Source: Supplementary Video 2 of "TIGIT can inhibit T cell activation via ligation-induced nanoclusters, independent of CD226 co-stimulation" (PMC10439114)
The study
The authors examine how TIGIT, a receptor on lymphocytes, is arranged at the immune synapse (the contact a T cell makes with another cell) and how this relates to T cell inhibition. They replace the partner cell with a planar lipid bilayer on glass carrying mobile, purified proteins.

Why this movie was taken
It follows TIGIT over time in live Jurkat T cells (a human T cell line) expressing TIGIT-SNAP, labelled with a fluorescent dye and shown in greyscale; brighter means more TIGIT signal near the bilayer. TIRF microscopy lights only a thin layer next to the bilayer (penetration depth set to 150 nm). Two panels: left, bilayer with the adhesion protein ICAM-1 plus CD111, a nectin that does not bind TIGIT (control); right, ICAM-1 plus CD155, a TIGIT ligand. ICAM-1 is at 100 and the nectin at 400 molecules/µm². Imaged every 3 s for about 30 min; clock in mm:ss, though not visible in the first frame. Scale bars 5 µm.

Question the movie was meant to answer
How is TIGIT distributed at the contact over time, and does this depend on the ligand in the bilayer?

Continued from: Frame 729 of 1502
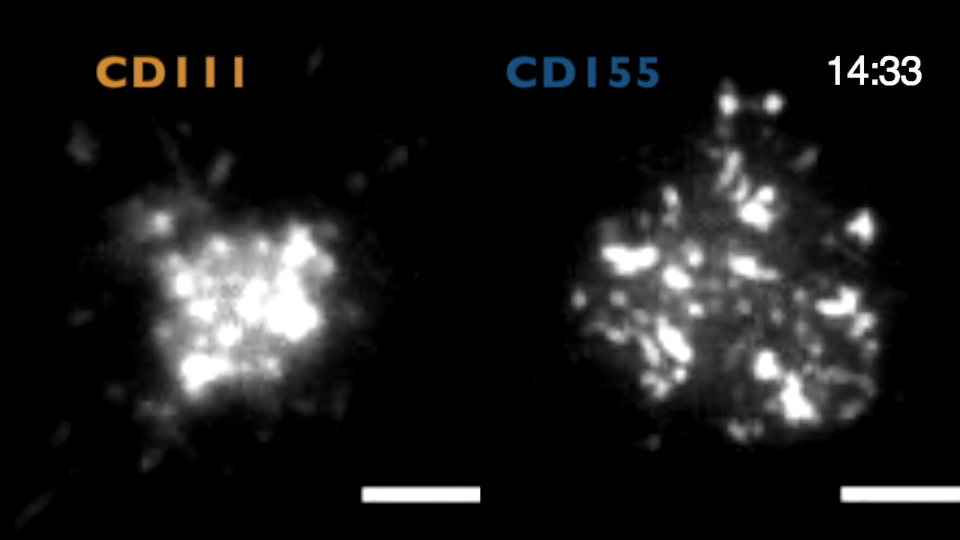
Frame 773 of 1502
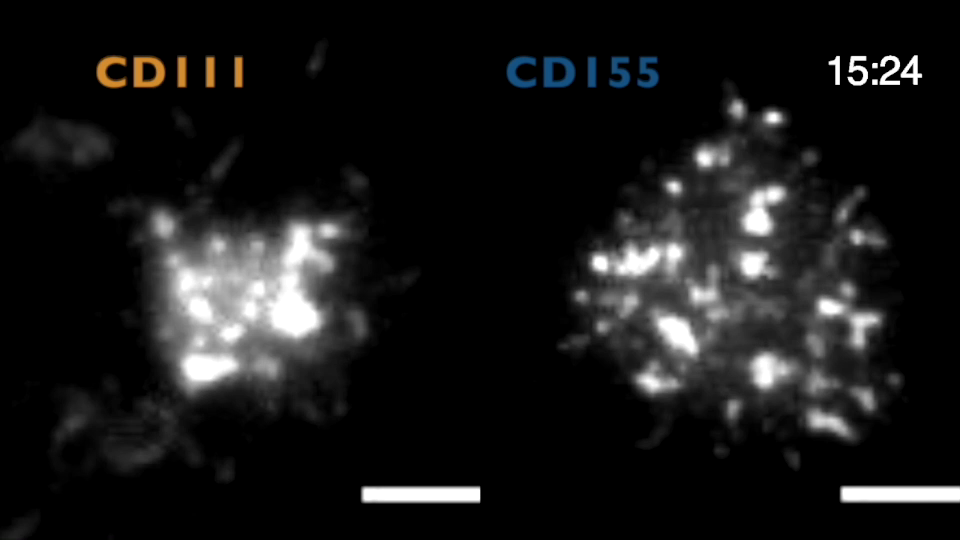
On CD155, the T cell draws one edge cluster apart lengthwise, so bound TIGIT assemblies stay deformable rather than setting with age. The cluster narrows into a bar by 14:51 and a beaded chain by 15:06. By 15:15 the link is gone, leaving an outer streak near the edge, while the interior body beside its inner end has brightened, perhaps by taking up some of the chain. Farther along the edge, another body splits in two by 14:51 and then thins. Meanwhile the central body rounds up again by 15:06, an upper streak condenses into a focus, and a diagonal interior bar hardly moves. Coalescence inside alongside outward stretching at the rim suits local protrusive pulling, still without central collection.

On CD111, diffuse TIGIT signal dims, leaving long-lived spots standing out, probably as membrane between them lifts. Faint, broad sheets several micrometres wide appear outside the contact by 15:15–15:24. They are probably thin membrane spreading near the glass, though whether they belong to this cell is unclear.

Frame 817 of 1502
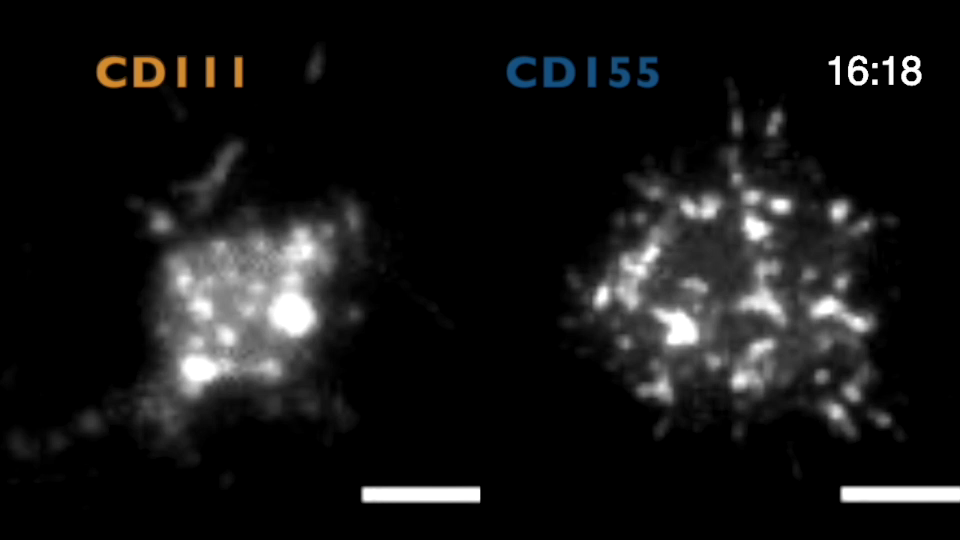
On CD155, the T cell clears TIGIT clusters from a zone about 3 µm wide, off-centre within the contact, and arranges them around it. The central body stretches into a curved streak over 3 µm long by 15:51, then condenses by 16:09 into a bar about 1 µm from where it began. At the opposite border, foci near the contact's edge move inward between 16:00 and 16:09 and line up in a row, while thin processes remain outside. That edge has probably retracted, leaving fibres still anchored by CD155, and the contact as a whole begins to shrink, losing about a tenth of its area and of its TIGIT signal. A third cluster tilts, fragments and thins into a chain along the zone's side. Faint haze inside suggests the membrane is still near the glass, so bound TIGIT was probably swept out by local actin movement, though slight lifting could contribute.

On CD111, one outlying sheet fades; the other narrows into a beaded process joined to a corner, so that one probably belongs to this cell. Diffuse TIGIT persists around a few long-lived, rounded patches.

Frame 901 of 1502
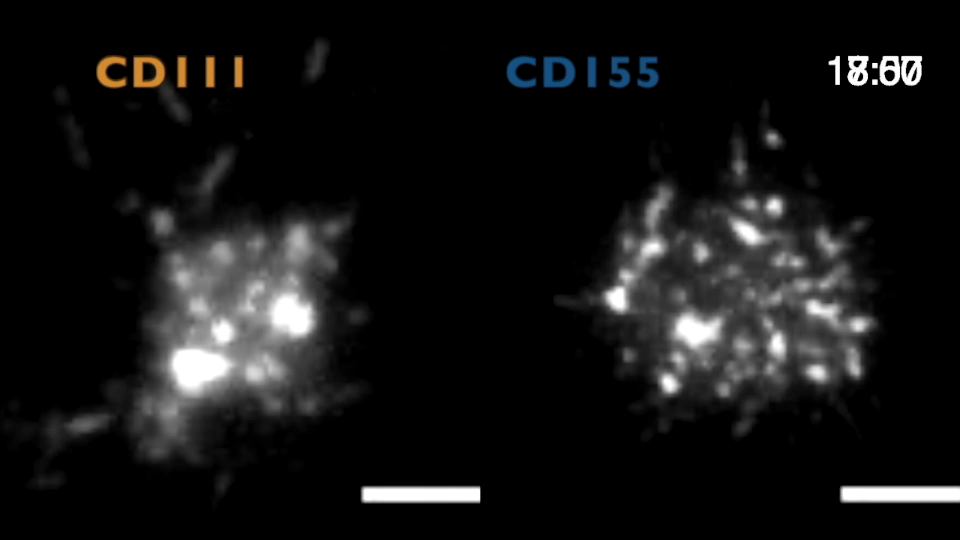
On CD155, the T cell breaks some larger TIGIT clusters into many small foci and short streaks, partly refilling the zone it had cleared, while its contact shrinks by nearly a fifth. Near the contact's middle, fragments join into a T-shaped cluster by about 16:50 and condense into a compact body by 17:09. That body opens into a curved streak by 17:27, then disperses into smaller pieces by about 17:40. Fine foci also spread into the cleared zone from about 17:40. They may be fragments carried in by local actin movement, or new TIGIT-CD155 clusters on freed ligand; the cleared state was therefore temporary. The large cluster beside it stays nearly fixed, only lengthening by about 18:00, while a bar near one edge divides and becomes a chain along the rim. The area falls from about 110 to 90 µm² as fringe processes withdraw, and TIGIT signal falls with it, still without central collection; the cell is probably retracting or lifting from its rim.

On CD111, diffuse TIGIT dims again, yet one long-lived patch grows and brightens to over 2 µm across. Such a local gain probably reflects gathering vesicles or a fold rather than the whole membrane settling closer. Thin processes appear outside.

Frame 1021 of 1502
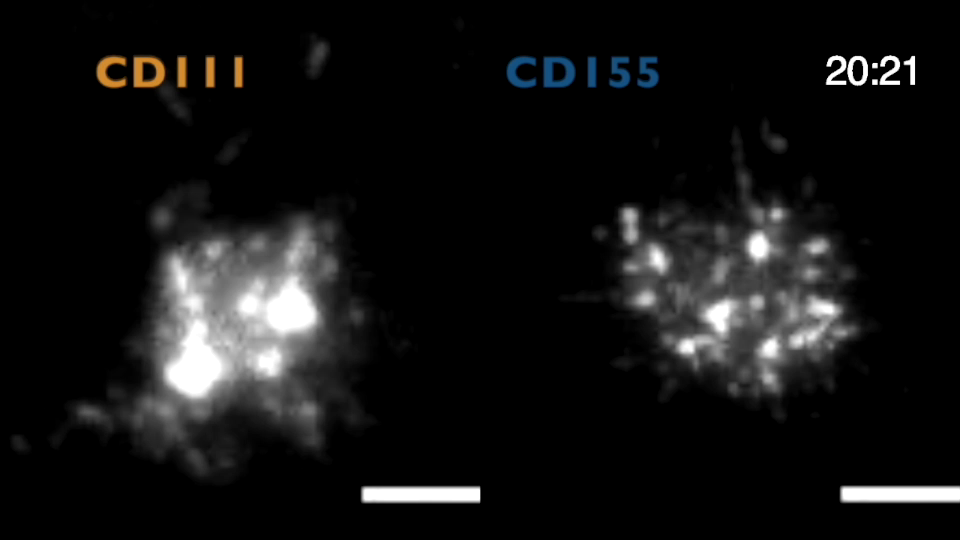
On CD155, the T cell draws in its contact by about a quarter, from roughly 90 to 70 µm², while its largest, previously steady TIGIT cluster opens into a ring about 1.5 µm across by 18:24. The ring lasts until about 19:12, then closes into an elongated body by 19:36 and a wedge by 20:21. Membrane lifting at its centre, local exclusion of TIGIT or actin pulling the cluster outward could each make the gap; its closure shows that even this stable assembly can reorganise. Many fine interior foci fade or join larger bodies: several become a bar by 18:45, which separates into two by 19:12, and an upper streak becomes compact. Some bound TIGIT probably coalesces, but the total signal falls by about a fifth, so TIGIT is also leaving the layer near the bilayer, being taken up, or bleaching. One thin outer process stays in place, probably anchored by CD155. Clusters remain scattered.

On CD111, the two large patches persist and grow streaks toward one edge by 20:21, amid diffuse TIGIT, and the contact does not shrink. Outlying processes mostly fade, and a sheet near 19:36 is transient, so the membrane still probes without lasting clusters there.

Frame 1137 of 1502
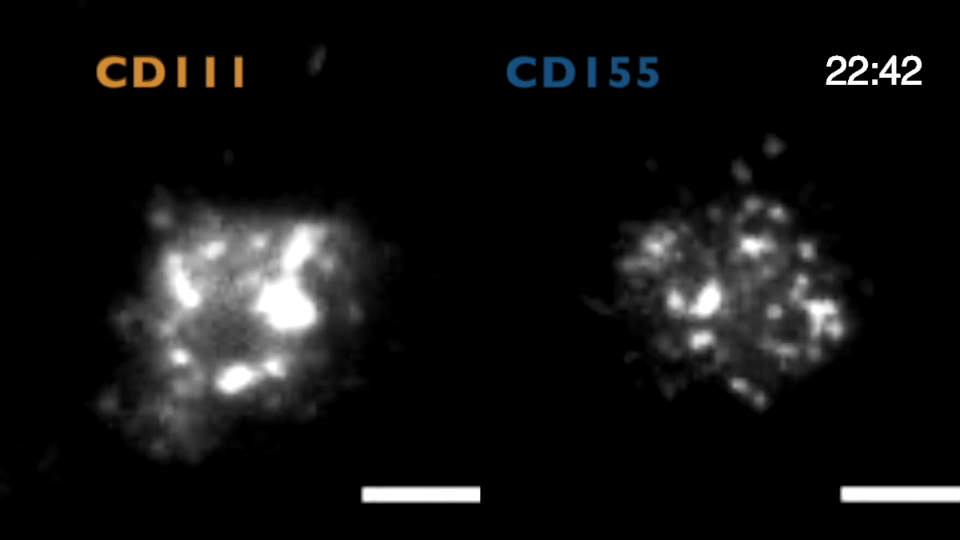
On CD155, the T cell first draws its TIGIT clusters into fine, often radial streaks, then keeps fewer compact bodies while losing TIGIT overall. Streaks are most evident around 20:45–21:09, as expected if bound TIGIT follows actin fibres or membrane ridges. By 22:42 many fine foci have dimmed or merged, leaving a dense body near the middle and a branched cluster at one edge, while an opposite edge cluster breaks into weaker foci. Bright cluster area falls by about a third and total signal by about a fifth, so coalescence alone cannot explain the change; lifting membrane, receptor uptake or bleaching of trapped TIGIT probably adds to it. The anchored outer process shortens by about 21:57 and only spots remain outside, perhaps membrane fragments still held by CD155. Clusters remain scattered.

On CD111, one of the two large patches divides into rounded bodies by 20:45, which form a row by 21:09; the other absorbs its small neighbour. Diffuse TIGIT strengthens until about 22:18, then falls by 22:42, exposing a dim zone about 2 µm wide in the middle. Membrane probably lifts there. The dividing, rounded patches suit moving vesicles better than a static fold, which weakens my earlier preference for folds.

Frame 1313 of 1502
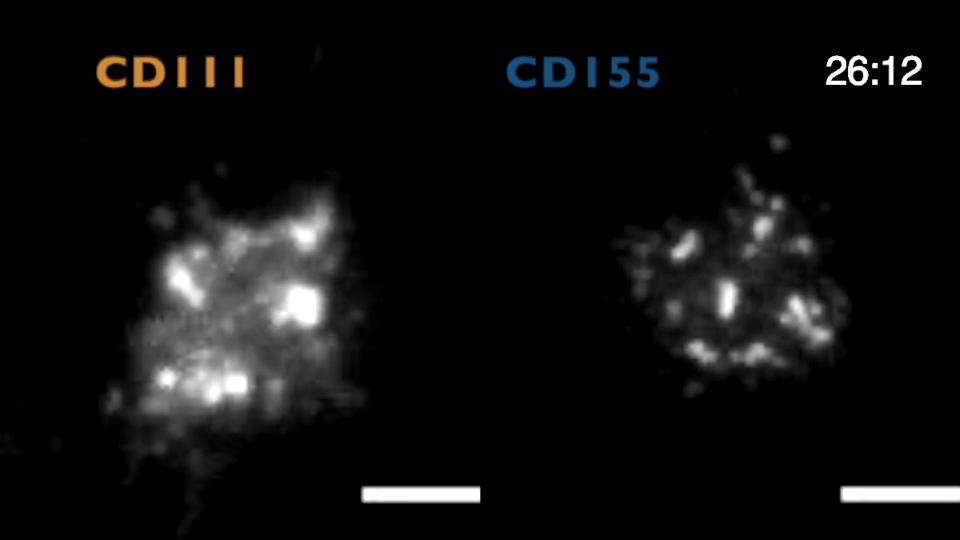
On CD155, the T cell continues to shrink its contact, from about 60 to 48 µm², and keeps fewer, dimmer TIGIT clusters. Fine foci spread across the contact at 23:15 but thin out by about 25:03. Some probably coalesce, but total TIGIT signal falls by about a third, so much of it is lost from view through lifting, uptake, release or bleaching. The dense inner body stays put until about 25:03, then shifts less than 1 µm toward the middle and shortens into a bar by 26:12. That one short move does not amount to central collection. The branched edge cluster compacts, stretches into a streak over 2 µm long by 25:03, then splits again. One border draws back gradually by about 1.4 µm, most of it before 25:39, leaving clusters lined along it, which suggests local retraction or detachment. One outlying spot stays anchored.

On CD111, diffuse TIGIT partly refills the dim middle, so the lifting was reversible. The largest patch shrinks, while another breaks into a curved row by 25:03 and regroups by 26:12, behaviour that again suits vesicles better than a static fold. The ragged corner withdraws as a thin process extends nearby.

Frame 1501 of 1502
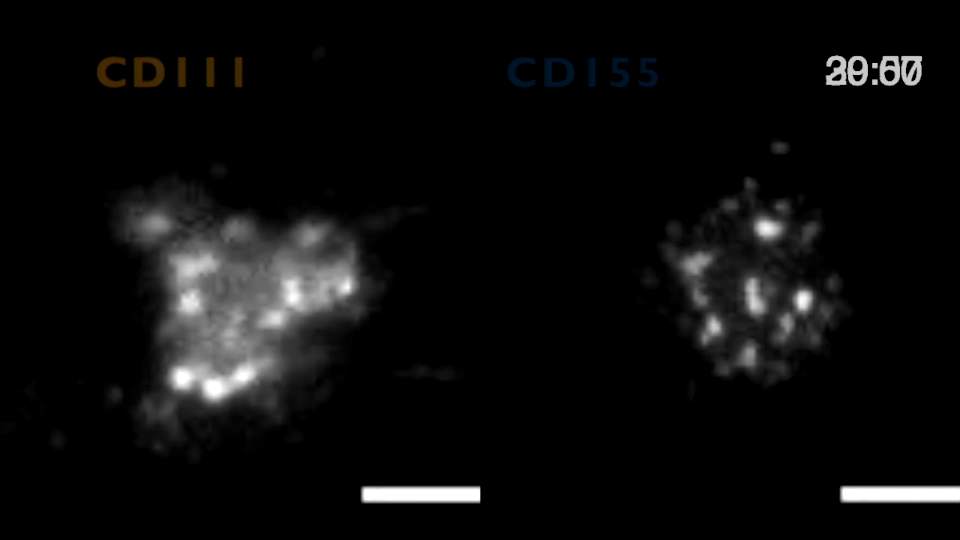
On CD155, the T cell narrows its contact further, from about 9 to 7.5 µm, and loses another quarter of its TIGIT signal, yet TIGIT stays in separate clusters to the end. Most narrowing occurs where one border withdraws its fringe, and nearby clusters move inward with it. The middle body shifts about 1 µm, mostly between 26:51 and 28:06, branches, then stays put while the other clusters remain scattered around it. Local retraction dragging bound TIGIT explains this better than central collection. One outlying spot remains anchored.

On CD111, the two large patches break into smaller bodies by 28:06, but the curved row near the edge persists, as vesicles might. A dim interior zone at 27:27 refills with diffuse TIGIT by 28:42. After 29:21 one corner withdraws abruptly as a lobe spreads opposite; the closing frame blends two moments, so finer detail is uncertain.

In these two cells, CD155 goes with discrete but deformable TIGIT clusters that persist, in falling number, as the contact shrinks, whereas CD111 leaves TIGIT diffuse with coarser patches over a broad contact. Inhibition itself is not shown.

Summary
TIGIT diffuses in the T cell membrane until CD155 in the bilayer binds it, while LFA-1 gripping ICAM-1 probably provides adhesion in both panels. On CD111, the T cell already touches the bilayer at the start and flattens within about two minutes. Its TIGIT stays mostly diffuse and rises and falls reversibly, lowest near 8:00 and highest as a broad mass near 13:00–13:40, with coarse, rounded patches that are probably vesicles or folds near the glass.

On CD155, the T cell first touches down at about 3:15. TIGIT gathers at scattered points by 4:30, which span about 11 µm by 5:54, probably where protrusion tips land. Membrane then fills in between them, and the contact spreads to about 130 µm² by about 13:00. Throughout, clusters fuse, stretch, split and condense, probably as actin and shifting membrane contact pull on bound TIGIT. They briefly surround a cleared zone near 16:18, and one forms a ring from 18:24 to 19:12. From about 15:00 the contact shrinks steadily, about fourfold to roughly 33 µm² (about 7.5 µm across). TIGIT signal falls about fivefold from its peak near 14:00, and clusters drop from about 40 to 16, yet they remain separate.

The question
The movie answers partly. How TIGIT is distributed is clear: on CD155 it forms many discrete, mobile clusters within about three minutes of touchdown (frames 297 and 449), which keep reshaping and never collect at the centre (645, 817, 1501). On CD111 it is mostly diffuse with a few coarse patches (449, 817, 1501).

Ligand dependence is strongly suggested, but there is only one cell per condition, and the two landed at different times. CD111 patches can also be bright and long-lasting (645), so neither brightness nor persistence proves binding. TIRF cannot fully separate enrichment from membrane proximity, bleaching may dim trapped TIGIT, and CD155 itself is not imaged. CD226 and CD96 can also bind CD155, and CD96 can bind CD111 (PMC8390200), so contact size need not reflect TIGIT alone. Inhibition is not tested.

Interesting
1. On CD155, TIGIT first appears at scattered points and one body is later carried outward (9:06–9:45). Microvillus or filopodium tips may capture ligand first, or even carry preformed TIGIT clusters. Moderately sure. Test: image TIGIT with a membrane dye and F-actin during landing, including a TIGIT mutant that cannot bind CD155.

2. TIGIT clusters deform, clear a zone and open a ring, but do not centralise. On bilayers with T cell receptor ligand and mobile ICAM-1, inward actin flow carries receptor clusters to the centre at about 0.05 µm/s (PMC12993941). The background lists no such ligand here, so local actin forces may dominate instead. Sure of the behaviour, unsure of the cause. Test: image actin, inhibit Arp2/3 or myosin II, and add a T cell receptor ligand.

3. On CD155, the contact contracts and loses TIGIT after about 15:00, while the CD111 contact stays broad. Retraction, receptor uptake or release, and bleaching of bound TIGIT could each contribute. Sure of the fall, unsure of the cause. Test: repeat with sparse illumination, a membrane dye and labelled CD155, in many cells.

4. On CD111, rounded TIGIT-bright bodies grow, divide and line up (20:45–21:09, 25:03). They could be a vesicular TIGIT pool near the contact. Unsure. Test: compare cell-impermeable and permeable SNAP dyes, and image Rab11 alongside TIGIT.

